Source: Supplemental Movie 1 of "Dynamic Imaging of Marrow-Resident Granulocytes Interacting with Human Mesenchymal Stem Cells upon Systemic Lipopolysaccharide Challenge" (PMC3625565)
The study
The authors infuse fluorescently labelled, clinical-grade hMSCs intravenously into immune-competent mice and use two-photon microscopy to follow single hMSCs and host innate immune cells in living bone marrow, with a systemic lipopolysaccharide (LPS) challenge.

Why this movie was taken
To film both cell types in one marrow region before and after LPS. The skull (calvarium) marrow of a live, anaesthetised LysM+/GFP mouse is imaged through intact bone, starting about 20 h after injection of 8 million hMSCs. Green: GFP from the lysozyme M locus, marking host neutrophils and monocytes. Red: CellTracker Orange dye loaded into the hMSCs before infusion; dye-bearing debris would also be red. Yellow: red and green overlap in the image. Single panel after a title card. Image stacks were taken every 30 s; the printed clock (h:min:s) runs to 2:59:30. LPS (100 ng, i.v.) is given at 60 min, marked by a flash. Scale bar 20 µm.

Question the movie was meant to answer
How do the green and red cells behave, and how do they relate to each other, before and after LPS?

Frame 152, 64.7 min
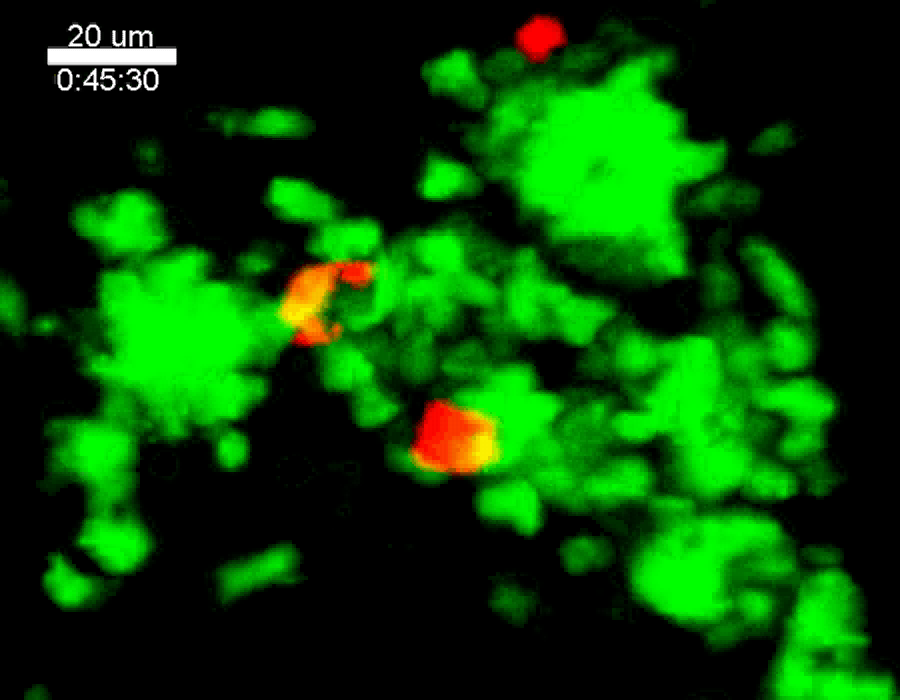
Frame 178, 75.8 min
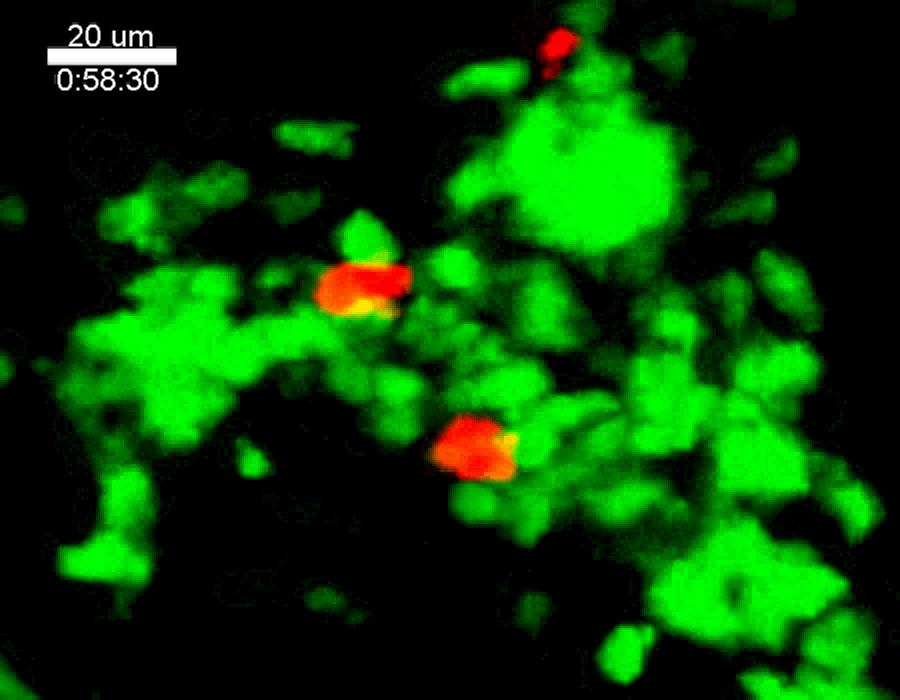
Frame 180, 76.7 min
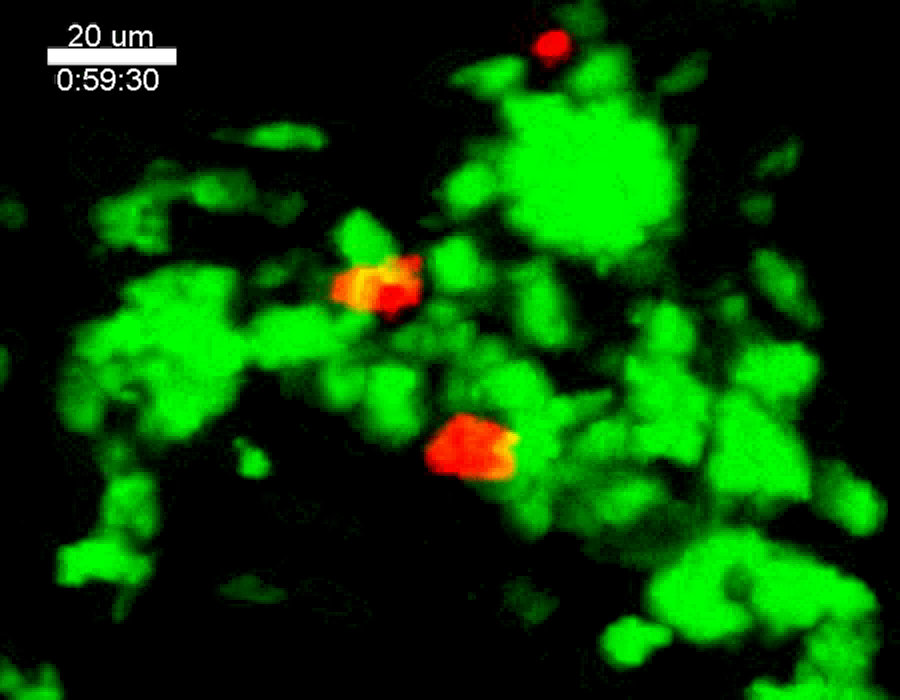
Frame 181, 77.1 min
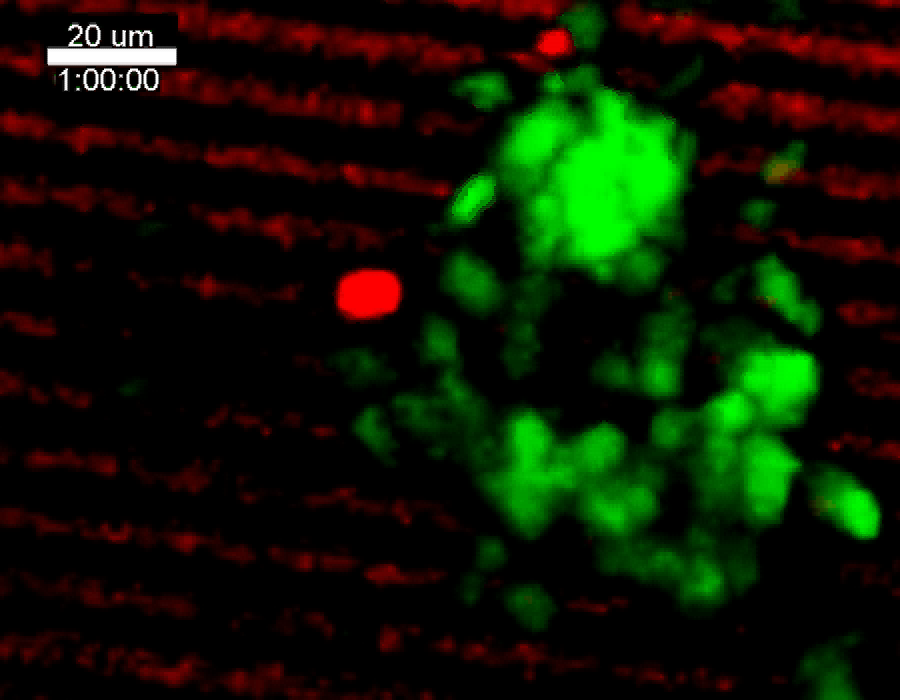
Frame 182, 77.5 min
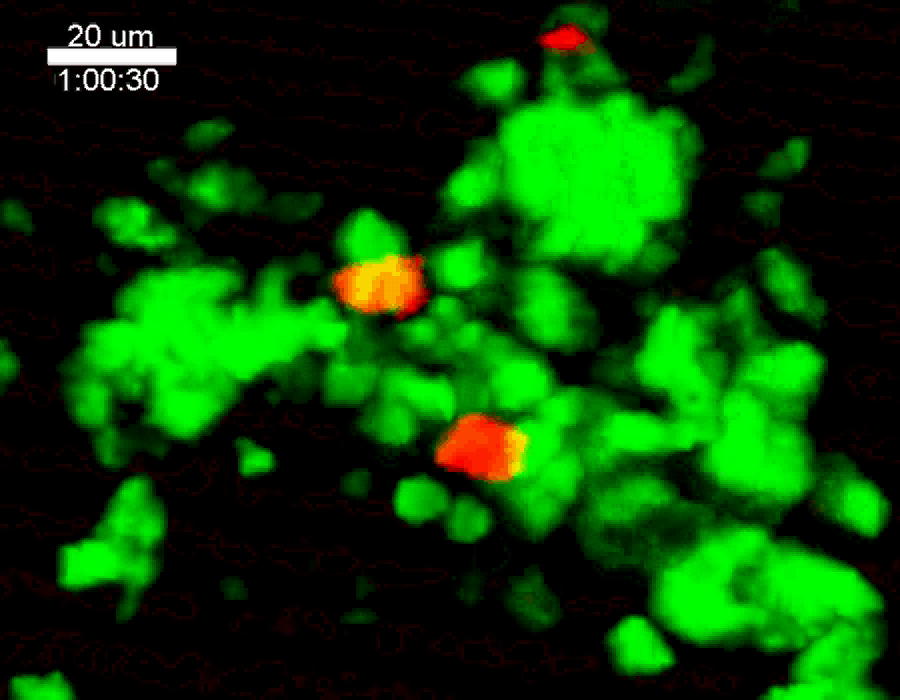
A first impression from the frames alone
A human body bends into a crescent around a dim GFP area, then becomes compact again without LPS. Seen: the compact body becomes ragged (about 0:39-0:41), then a crescent of roughly 12-15 µm around a dimly GFP-positive area (0:45:30-0:47:30). By 0:58:30 it is a solid block again, with no lasting fragments. A dying cell being nibbled should not easily regain a compact form. Inference: three readings remain open. A living hMSC may wrap around or partly enclose a host myeloid cell, reversing the usual predator-prey assumption. A phagocyte carrying the dye may be changing shape. Or the body may be tilting while a neighbour indents it. MSCs are known from other work to bind and sometimes take up neutrophils, but nothing here proves uptake.

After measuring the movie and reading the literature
Dyed cell grows arms, then rounds up again
In the skull marrow of a living mouse, one of three dye-labelled bodies, thought to be an infused human stem cell, put out arms for about 17 minutes and became compact again without lasting fragments, but the film cannot show that it was alive or that it enclosed a host cell.

What cannot be decided comes first: without z-stacks, a viability marker or a human marker, neither equal-depth contact, active force nor a living hMSC can be shown.

The shape change itself is real. In 1 of 3 dyed bodies, before LPS, solidity fell from 0.92 to about 0.7, stayed low from 37 to 53 minutes and returned to 0.91 by 57-60 minutes, while the other two bodies in the same stacks stayed compact. Thin arms grew from about 2 to 26 µm² and went. Projected area afterwards was not reduced, but the red is saturated and this body's area varied between 69 and 132 µm² in other windows, so this argues only against a large loss.

It is less neat than a crescent around a cell. Pieces were separate even at low threshold in 4 of 14 sampled frames and joined in 10. A bright GFP cell rested beside the bay, its peak outside the bay's centre, with the upper arm along or over its edge. Green in the bay was unremarkable in the reader's own frames (40th-81st percentile of random placements). Over the whole episode, however, it was above the median in 27 of 33 frames and high in 8. The body borders dense green cells, so this is expected without enclosure, but a dim cell in the bay is not excluded. Enclosure has no clear support.

I favour extension and retraction of real arms, at about 50%. Passive moulding is the main rival; near-fragmentation and a dye-bearing host phagocyte remain. The authors count only 18 of 151 pre-LPS red events as intact hMSCs, and another group recovered no viable infused mouse MSCs from marrow. A 6 µm shift of the body does not settle it: most of it came after the arms had shrunk, and the reference bodies drift by up to 4.5 µm against each other.

The reversal did not repeat in the one other movie. There a body with a similar-looking arm broke into several pieces, as the authors report. That like beginnings can end differently rests on two bodies and an eye comparison.

The paper shows this body only from LPS onwards, as compact cell 2, and calls such cells intact. Protrusions by confined hMSCs are known in culture, as is neutrophil uptake. What is left as new is one described reversible episode: sound as an observation, modest in interest, with its mechanism untested.

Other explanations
1. Passive moulding or stretching by neighbours, with or without tilt: about 22%. For: moving neighbours and unstable projected area. Against: tilt of a rigid flat body does not give two arms and separated pieces.
2. Near-fragmentation, with pieces pinched off and later overlapping the body only in projection: about 13%. For: pieces separate in 4 of 14 sampled frames; Movie 2 begins alike and breaks up (1 piece to 4-5); the upper piece lies over the GFP cell. Against: no lasting fragments, area not reduced.
3. A host phagocyte carrying dye, as an exclusive reading: about 10%. It could make the same movement. For: the authors count only 18 of 151 pre-LPS red events as intact hMSCs. Against: B1 is large and at times low in GFP (mean 30 at 24 min); a GFP-negative macrophage is not excluded.
4. Engulfment or enclosure of a myeloid cell by an hMSC: about 5%. For: bay GFP is often above the local median (27 of 33 frames), and a dim GFP cell in the bay cannot be excluded. Against: not distinctive in the reader's own frames; the bright cell's peak lies outside the bay centre.
5. Bay carved by channel subtraction (used by the authors in some analyses): full subtraction is excluded because strongly yellow pixels remain (up to 26% of the body; 0-1% after 51 min) and the upper arm is yellow over the GFP cell; red area does not follow GFP (B1 r -0.05). Partial subtraction is unlikely but not excluded: the bay was greener than the body in 9 of 14 sampled frames.

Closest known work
Nearest: PMC3625565 (source, opened). Same body, called intact, and fragmentation of another body; what is left as new is the description of one reversible arm-forming episode.
PMC6779744 (passages opened): cultured hMSCs push protrusions and cell body through pores while the nucleus stays behind. Same: protrusive hMSC in confinement. Differs: in vitro, no myeloid cells.
PMC10349065 (passages opened): MSCs, including human, take up end-stage neutrophils in culture; in vivo prevalence left open. Differs: uptake is not shown here.
PMC6763726 (passages opened): monocytes phagocytose complement-coated MSCs, the usual direction.
PMC3458305 (passages opened): no viable infused mouse MSCs recovered from marrow; label may be debris or phagocytosed MSC. Bears on identity.
PMC12518853 (passages opened): MSC transplantation triggers marrow neutrophil aggregation; not cell shape.
PMC10329692 (search abstract only): stressed neuronal cells recover from blebbing.

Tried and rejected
- GFP enrichment in the bay as evidence of enclosure: not distinctive in the reader's frames, although often above the median over the whole episode; inconclusive, not a clean negative.
- Full channel subtraction: excluded.
- Stack-wide artefact: B2 and B3 stay compact. No repeated frames; smallest mean frame difference 2.99 grey levels.
- The shift relative to B2 as proof of crawling: dropped, because of its timing and the drift between reference bodies.
- A fixed-box measurement gave false solidity near 0.35 at 33-36 min because B2 entered the box; replaced by tracking in a check. Checks gave no result.
- The Movie 2 piece count later falls to 2 (frame 185 on), so its pieces are not all followed to the end; solidity was not measured there.
- No tool calls remained at the final check, so no further test could be run.

